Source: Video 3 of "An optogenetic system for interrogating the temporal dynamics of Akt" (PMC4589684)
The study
The authors built a photo-activatable Akt. The Akt kinase domain is fused to the light-sensitive part of CRY2 (CRY2-Akt), and its partner CIBN is anchored at the plasma membrane (Myr-CIBN). Blue light makes the two bind, to switch on Akt signalling in living cells.

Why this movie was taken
To follow a downstream target of Akt, the transcription factor FoxO1, in a single cell. A serum-starved C2C12 mouse myoblast expresses Myr-CIBN, CRY2-Akt and FoxO1-mCherry, and is stimulated with 440-nm laser light. For these assays the methods give 6 to 12 pulses at 1-min intervals in the middle of the experiment; the exact pulse times in this movie are not stated. One panel, confocal; red should be FoxO1-mCherry. The printed clock runs from 00:00:00 to 02:00:00, read as h:min:s, over 161 frames (about 45 s apart if evenly spaced). Scale bar 10 µm.

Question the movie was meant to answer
Does the distribution of FoxO1 within the cell change over the recording, and if so where, when and how?

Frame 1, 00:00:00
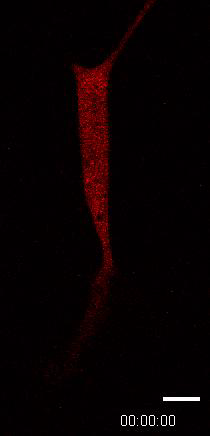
This serum-starved C2C12 myoblast carries a light-operated switch on the pathway that positions FoxO1. FoxO1 shuttles continually between nucleus and cytoplasm. From other work, active Akt phosphorylates it, which promotes 14-3-3 binding, weakens nuclear import and favours export, silencing its target genes. Low Akt activity lets dephosphorylated FoxO1 build up in the nucleus. Here, blue light should make CRY2-Akt bind Myr-CIBN at the plasma membrane, where Akt's own activating phosphorylation can occur. FoxO1-mCherry then serves as a downstream readout: a fall in the nuclear-to-cytoplasmic ratio would report Akt activity, and a rise would report its loss.

At the start, the spindle-shaped cell holds FoxO1 throughout its body and into its long processes. No nucleus stands out as brighter or darker, so nuclear and cytoplasmic concentrations are probably similar, rather than strongly nuclear as starvation might predict. Residual Akt activity, some dark activity of the switch, or overexpressed FoxO1 exceeding import or retention capacity could each explain this. The small dark spots in the lower body are probably vesicles or organelles that exclude the protein. The processes look dimmer mostly because they are thin or leave the focal plane, so they do not demonstrate lower FoxO1 concentration. Akt activity itself is not visible here.

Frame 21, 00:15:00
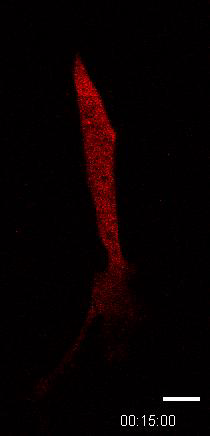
The myoblast is repolarising toward its lower end while FoxO1 stays spread through the cell. The long upper process thins and dims, is still attached at 05:15 and is gone by 06:00, so it probably lets go or recoils within a single 45-second step. Its stump is then absorbed, turning the forked upper end into a single taper. From about 2 minutes, a faint, broad sheet spreads from the base of the lower process, while the process beyond it thins. This resembles a lamellipodium forming opposite a retracting tail, probably through Rac- and Arp2/3-driven actin assembly at one end and myosin contraction with adhesion release at the other, though none of these is labelled.

FoxO1 shows no sustained nuclear accumulation or clearance, so there is no sign of a shift in Akt output. The brighter upper tip is probably thicker, retracted cytoplasm, and its straight lower border looks like a scan-line effect. If light comes mid-experiment, this is baseline, and the remodelling cannot be credited to the switch. Such shape changes will complicate later intensity comparisons.

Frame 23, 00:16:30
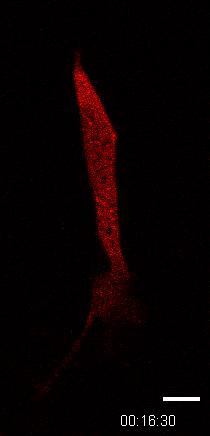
The myoblast keeps remodelling its two ends while FoxO1 stays distributed through the cell, with only a slight dimming of the mid-body. The upper taper remains brighter than the mid-body, but its straight lower border has gone and the signal now grades smoothly. This supports the earlier reading: the border was a scanning effect, while the brighter end is probably thicker, retracted cytoplasm. A faint thread extending from that tip could be a retraction fibre or a thin process coming into focus.

At the opposite end, the thin sheet persists beside the lower process and its faint margin shifts, with a side lobe becoming clearer. A small spike at the sheet's neck appears and is gone within about 90 seconds, consistent with exploratory, actin-driven protrusion, though actin is not labelled.

The mid-body has slipped from about equal brightness with the cytoplasm at its ends to roughly 0.9 of it, a small but steady fall over the last few frames. No nuclear outline emerges. The body also widens here, so a flatter cell could explain the fall, but slight early export, from dark activity of the switch or the cell's own Akt, cannot be excluded.

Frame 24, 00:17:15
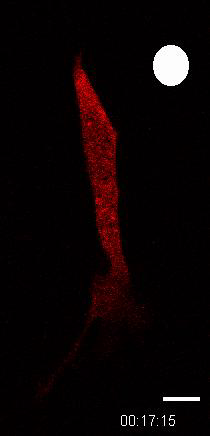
The myoblast has probably just received its first 440-nm pulse: a solid white disc, which looks like an added stimulation marker rather than part of the cell, appears beside it at 17:15. If so, the preceding 17 minutes are the dark baseline, and light starts earlier than the "mid-experiment" timing allowed for in an earlier note.

In other work, blue light excites CRY2 and it binds CIBN within seconds, so CRY2-Akt should now be gathering at the membrane, though it is not visible here. Akt must then be phosphorylated, and FoxO1 phosphorylated, bound by 14-3-3 and carried through nuclear pores, steps that usually take minutes.

FoxO1-mCherry fits that lag: it still fills the cell body, brightest in the upper taper, with no clear nuclear outline. The slightly dimmer mid-body was already present before the marker, so it cannot be credited to light. The lower sheet and process are nearly unchanged.

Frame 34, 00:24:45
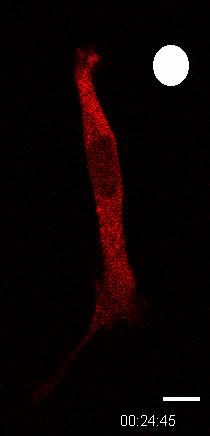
The myoblast is now moving FoxO1 out of its nucleus, the first clear sign in this movie of rising Akt output. The nuclear-to-cytoplasmic ratio holds near 0.83 until 18:45, turns steeply down from about 19:30, roughly two minutes after the marker appeared, and reaches about 0.47 by 23:15 to 24:45. An oval dim zone, probably the nucleus, is hinted at by about 20:00 to 21:00, distinct by 22:30 and sharp at 24:45. A lag of a few minutes fits membrane recruitment of CRY2-Akt, FoxO1 phosphorylation, 14-3-3 binding and net export through nuclear pores. The nuclear signal drops by nearly a third while the cytoplasm at both ends brightens, which bleaching would not do and redistribution would, though a focus shift could sharpen the outline. Some dimming preceded the marker, so not all of the fall can be credited to light. Signal remains inside, so clearance is partial or overlying cytoplasm contributes.

The marker stays on in every frame from 17:15 to 24:45, so it probably denotes the whole stimulation period.

The upper tip sprouts a small hooked protrusion, and the lower neck widens as the side sheet draws in. Akt can promote protrusion, but this cell was already remodelling in the dark.

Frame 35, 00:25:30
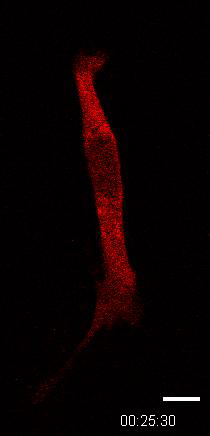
The myoblast has probably just received its last light pulse: the stimulation marker, present at 24:45, is gone at 25:30. Light would then have lasted roughly 8 minutes, which fits 6 to 12 pulses at 1-min intervals and supports reading the marker as the whole stimulation period.

FoxO1 remains depleted from the nucleus, still a dim oval between brighter cytoplasm at both ends. One 45-second interval is too short to expect reversal. In other work, CRY2 and CIBN separate over several minutes in the dark, after which phosphatases must still inactivate Akt and dephosphorylate FoxO1 before 14-3-3 releases it for import. The slightly softer contrast of the oval is within frame-to-frame variation, so it is not evidence of re-entry. Continued dimming would suggest lingering Akt activity; refilling would suggest the switch is reversible.

At the upper tip, the hooked protrusion broadens into a blunt lobe, probably ongoing actin remodelling rather than a response to light ending.

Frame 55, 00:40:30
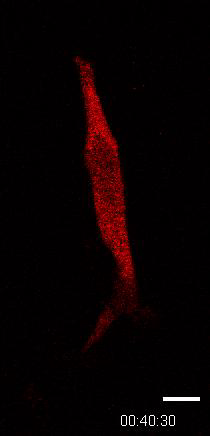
The myoblast's nucleus is regaining FoxO1, so Akt output has probably fallen now that the light is off. Clearance outlasts stimulation: the nuclear-to-cytoplasmic ratio is lowest, about 0.43, at 26:15 to 27:45, begins to rise at about 30:00, and reaches roughly 0.62 by 36:00 to 40:30, where the nucleus is softer in outline but still clearly dimmer than the cytoplasm. Refilling thus starts about five minutes after the marker vanished and is only partial here. In other work, CRY2 and CIBN separate over about five minutes in the dark (PMC5309899); phosphatases must then inactivate Akt and dephosphorylate FoxO1, freeing it from 14-3-3 for import, though none of these steps is visible. The nuclear signal itself climbs by about 40% while the cytoplasm stays bright, which argues against the oval having been bleached and favours a reversible switch. A focus shift or more overlying cytoplasm could also blur the nuclear outline, so a lasting recovery would be stronger evidence.

The lower process shortens and thickens, leaving a faint remnant near its old tip, while the sheet at its base narrows and a small lobe emerges opposite. Retraction probably involves actomyosin contraction and adhesion release. The upper lobe also collapses to a point. Lost Akt signalling could contribute, but similar remodelling occurred before light.

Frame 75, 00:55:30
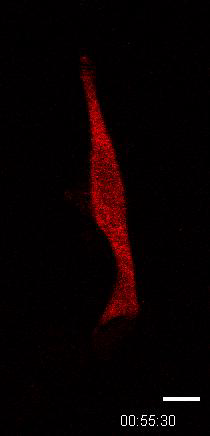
The myoblast's FoxO1 recovery continues slowly but remains incomplete. By 51:00 to 55:30, half an hour after the marker vanished, the nucleus is about as bright as it was before light, yet the cytoplasm around it is brighter than it was, so the nuclear-to-cytoplasmic ratio reaches only about 0.7 instead of the starting value near 1. The sharp oval does not return. This strengthens the case for a reversible switch over a brief focus shift, but import and export have settled at a more cytoplasmic balance than at the start. Lingering Akt activity could hold FoxO1 back; so could a body that has thickened around the nucleus and makes the cytoplasm look brighter.

The lower process is drawn into the body by about 48:00, leaving a fan-shaped end with a concave edge, perhaps spanned by contractile actin between adhesions. A faint sheet then spreads beyond that edge by 53:15 to 55:30, and a thin lateral protrusion grows beside the nucleus. Both borders of the dim region shift about 2 µm toward the lower end as the upper taper lengthens, so the nucleus may be moving that way.

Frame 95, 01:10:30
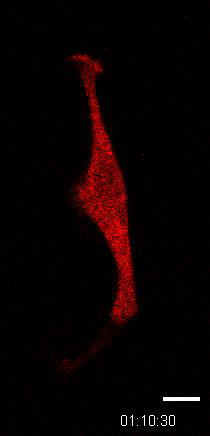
The myoblast keeps FoxO1 near its recovered distribution while it rebuilds protrusions at three sites. The nuclear region stays only mildly dimmer than the cytoplasm around it, with no return of the sharp oval and no nuclear accumulation. Some 45 minutes after the light ended, import and export are therefore probably still close to balance. The dim area looks slightly better defined at 01:08:15 and 01:10:30, but cytoplasm now fills a bulge beside it, so contrast with that cytoplasm could explain this without renewed Akt output. It also shows no clear further shift toward the lower end, leaving nuclear movement uncertain.

The lateral protrusion begins as a faint sheet, thickens from about 01:00, extends a spike by 01:08:15, then becomes a blunt lobe as the spike disappears. The lower sheet narrows into a thin process that lengthens, and the upper tip fans out late, then becomes hooked. Actin-driven protrusion with local retraction probably underlies this; its timing, long after stimulation, argues against a direct light effect.

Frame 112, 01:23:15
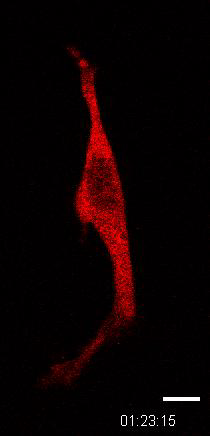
The myoblast is clearing FoxO1 from its nucleus a second time, so Akt output has probably risen again. From about 01:11 the nucleus dims by nearly a fifth while the cytoplasm around it brightens, taking the nuclear-to-cytoplasmic ratio from about 0.75 to 0.52 by 01:23:15. The nuclear oval is faint at 01:12:45, distinct by 01:15:00, and remains well defined through 01:23:15. This fall is slower than the first and rests more on brighter cytoplasm than on nuclear loss.

No stimulation marker appears in this interval or at any time since the first light period ended, about 46 minutes before this clearance began, so the trigger is uncertain. An unmarked pulse, dark activity of CRY2-Akt, or endogenous PI3K-Akt signalling, perhaps rebounding through feedback, could each drive export. Less cytoplasm over the nucleus or a focus shift could sharpen the oval too, especially as the cell is changing shape. This weakens the case for attributing every clearance to the marked light.

The lateral lobe compacts, leaving a thin thread beneath it. The lower process brightens and its end broadens, probably as cytoplasm fills it, while the upper hook is lost, leaving a thin, beaded tip.

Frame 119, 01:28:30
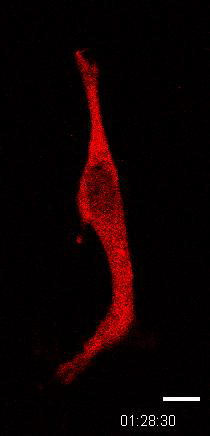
The myoblast is holding FoxO1 out of its nucleus, so Akt output has probably stayed raised. The nuclear oval remains about as dim and well defined at 01:28:30 as at 01:23:15, with bright cytoplasm around it. This clearance has now lasted over 13 minutes without a marker in the frames I have. It persists while the lateral lobe flattens into the cell's side, which makes contrast with that bulge a less likely explanation, but the trigger is still unknown.

The lower process fills at its bend: the dim neck of 01:24:00 becomes a thick, bright column by 01:27:00 to 01:28:30, while the far tip shortens. Cytoplasm probably flows or contracts into this segment, although its settling into the focal plane could contribute. A very faint sheet also appears outside the bend. The thread beneath the old lobe rounds into a small bead, probably a retraction-fibre remnant, either detached or tethered too thinly to see.

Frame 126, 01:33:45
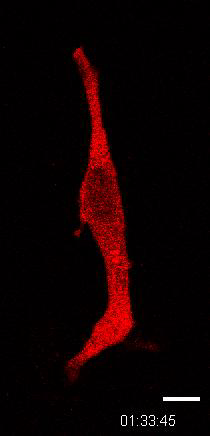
The myoblast still keeps FoxO1 out of its nucleus, so Akt output has probably not yet fallen far. The nuclear oval is dimmest at about 01:30 to 01:31:30, when the nuclear-to-cytoplasmic ratio is just under 0.5, and stays dim through 01:33:45, nearly 19 minutes after it became distinct. The first clearance had begun refilling within about eight minutes of its oval becoming distinct. The second is therefore shallower but more persistent, which suggests longer-lasting input or slower shut-off, although the trigger remains unseen. The ratio edges up to about 0.55 at the end and the lower edge of the oval grades more gently into the cytoplasm, but this is too slight to count as re-entry.

The bend of the lower process swells into a bright foot while the column above it becomes mottled and slightly dimmer. Cytoplasm is probably accumulating there, perhaps pushed by actomyosin contraction, though thickness and focus also affect brightness. Outside the bend, the faint sheet condenses into a thin side process, probably a new protrusion. The bead beside the nucleus now shows a short stalk to the cell, so it is probably tethered rather than detached.

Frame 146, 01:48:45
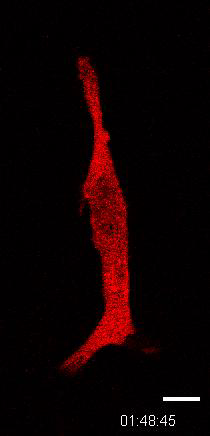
The myoblast is letting FoxO1 back into its nucleus, so the second rise in Akt output is probably fading. The oval loses contrast gradually from about 01:34: the nucleus brightens by about a fifth and the nuclear-to-cytoplasmic ratio climbs from about 0.55 to 0.65 by 01:43, then holds, still incompletely refilled at 01:48:45. The ratio stayed below 0.6 for about 25 minutes, against about 14 for the first clearance, but this one also reverses, probably as phosphatases overtake Akt and import regains ground. Its trigger is still unseen. The upper and lower borders of the dim area both shift about 3 µm toward the lower end and keep their spacing, as do small dark spots near its two ends, so the nucleus is probably being carried that way as the body narrows into a straighter column. Cytoplasm over it could still account for part of the softening.

The lower foot loses its excess brightness while the column above fills out, suggesting that cytoplasm redistributes back along the cell, perhaps as local contraction eases. The shoulder beside the nucleus draws upward, and its stalked bead thins to a short thread, which fits retraction. The faint side process persists, and a small bump appears late on the upper process.

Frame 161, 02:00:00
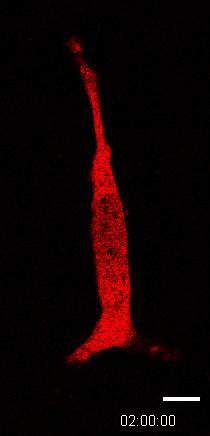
The myoblast ends the recording with FoxO1 partly back in its nucleus, so Akt output has probably stayed low since the second clearance faded. The nuclear-to-cytoplasmic ratio edges up from about 0.65 to 0.7 and levels there; the nuclear region remains diffusely dim through 02:00:00 and neither sharpens into an oval again nor becomes brighter than the cytoplasm. That matches the plateau reached after the first clearance, below the near-equal distribution of the start, so refilling is incomplete or balanced by continuing export.

The nucleus is probably sliding toward the lower end: the dim area's upper border and two small dark spots, one near each end of it and perhaps nucleoli excluding FoxO1, all shift about 5 µm that way in step while the lower foot stays in place. The shoulder beside it is absorbed after 01:56, the upper process thins and lengthens, and the lower process shortens as the side process extends, perhaps a change of leading protrusion.

Overall, FoxO1 left the nucleus twice and partly returned twice. Only the first exit accompanied marked light, so one cell without a dark control supports, but cannot prove, light-driven export.

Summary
FoxO1 shuttles between nucleus and cytoplasm. In other work, active Akt phosphorylates it, promoting 14-3-3 binding and cytoplasmic retention, and the phosphatase PP2A helps reverse this (PMC11899004). Here blue light should recruit CRY2-Akt to Myr-CIBN at the membrane, and FoxO1-mCherry reports the outcome; Akt itself is not visible.

For about 14 minutes the starved myoblast kept FoxO1 about equally in nucleus and cytoplasm, a ratio near 1, while it reshaped both ends. The ratio then drifted to about 0.85 as a stimulation marker appeared at 17:15. The marker stayed on until 24:45, and in another movie of the study it spans the whole pulse train. From about 19:30 the ratio fell steeply, reaching about 0.43 at 26:15 to 27:45. It began to rise at about 30:00, passed 0.6 near 36:00, and peaked at just under 0.8 at about 01:06. A second clearance began at about 01:11 with no marker, reached just under 0.5 at about 01:31, and eased to about 0.7 by the end. FoxO1 was therefore probably exported twice and partly reimported twice, as Akt output rose and fell. Protrusion and retraction continued throughout, including before light.

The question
Yes, FoxO1's distribution changes: it leaves the nucleus for the cytoplasm, partly returns, leaves again and partly returns again. The movie answers where and when fairly clearly, but how only partly. The steep exit starts about two minutes after the marker, and refilling about five minutes after the marker ends, close to the roughly five-minute separation of CRY2 and CIBN reported elsewhere (PMC5309899). Nuclear signal falls while cytoplasmic signal rises, which supports redistribution over bleaching. The 24:45 frame shows the first clearance, 55:30 the partial recovery, 01:28:30 the second clearance and 02:00:00 its partial reversal. The small drift before the marker, the unmarked second exit, changing cell thickness, possible focus shifts and the lack of a dark or kinase-dead control prevent proof that light-activated Akt caused either. The authors' caption calls the movement oscillatory; two troughs about an hour apart are too few to establish a rhythm.

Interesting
1. The second nuclear clearance is shallower but lasts longer than the first (below a ratio of 0.6 for about 25 versus 14 minutes), and no frame carries a marker then. It could reflect unmarked light, lingering CRY2-Akt, or feedback within the cell's own PI3K-Akt network; in other epithelial cells, Akt activity read by a FOXO3a reporter can fluctuate or oscillate under metabolic stress (PMC5730373). I am fairly sure of the clearance, unsure of its cause. Test: check the laser log, then repeat in darkness, with PI3K or Akt inhibitors, and with Akt-insensitive FoxO1.

2. The cell's total signal nearly doubles over two hours, and the nuclear-to-cytoplasmic ratio never returns to its starting value even when the nucleus itself is as bright as before. FoxO1-mCherry may be accumulating in the cytoplasm, the cell thickening as processes retract, or residual Akt holding it out. I am confident of the brightening and the lasting ratio change, not their source. Test: z-stacks with a co-expressed volume marker, and cycloheximide.

3. The nucleus slides roughly 10 µm toward the lower end over the last 50 minutes, carrying two dark spots in step, as a side process extends there and the opposite process thins. This is probably nuclear repositioning as the cell repolarises; I am fairly sure of the movement. Test: a DNA label with actomyosin or microtubule inhibitors, comparing illuminated and dark cells.

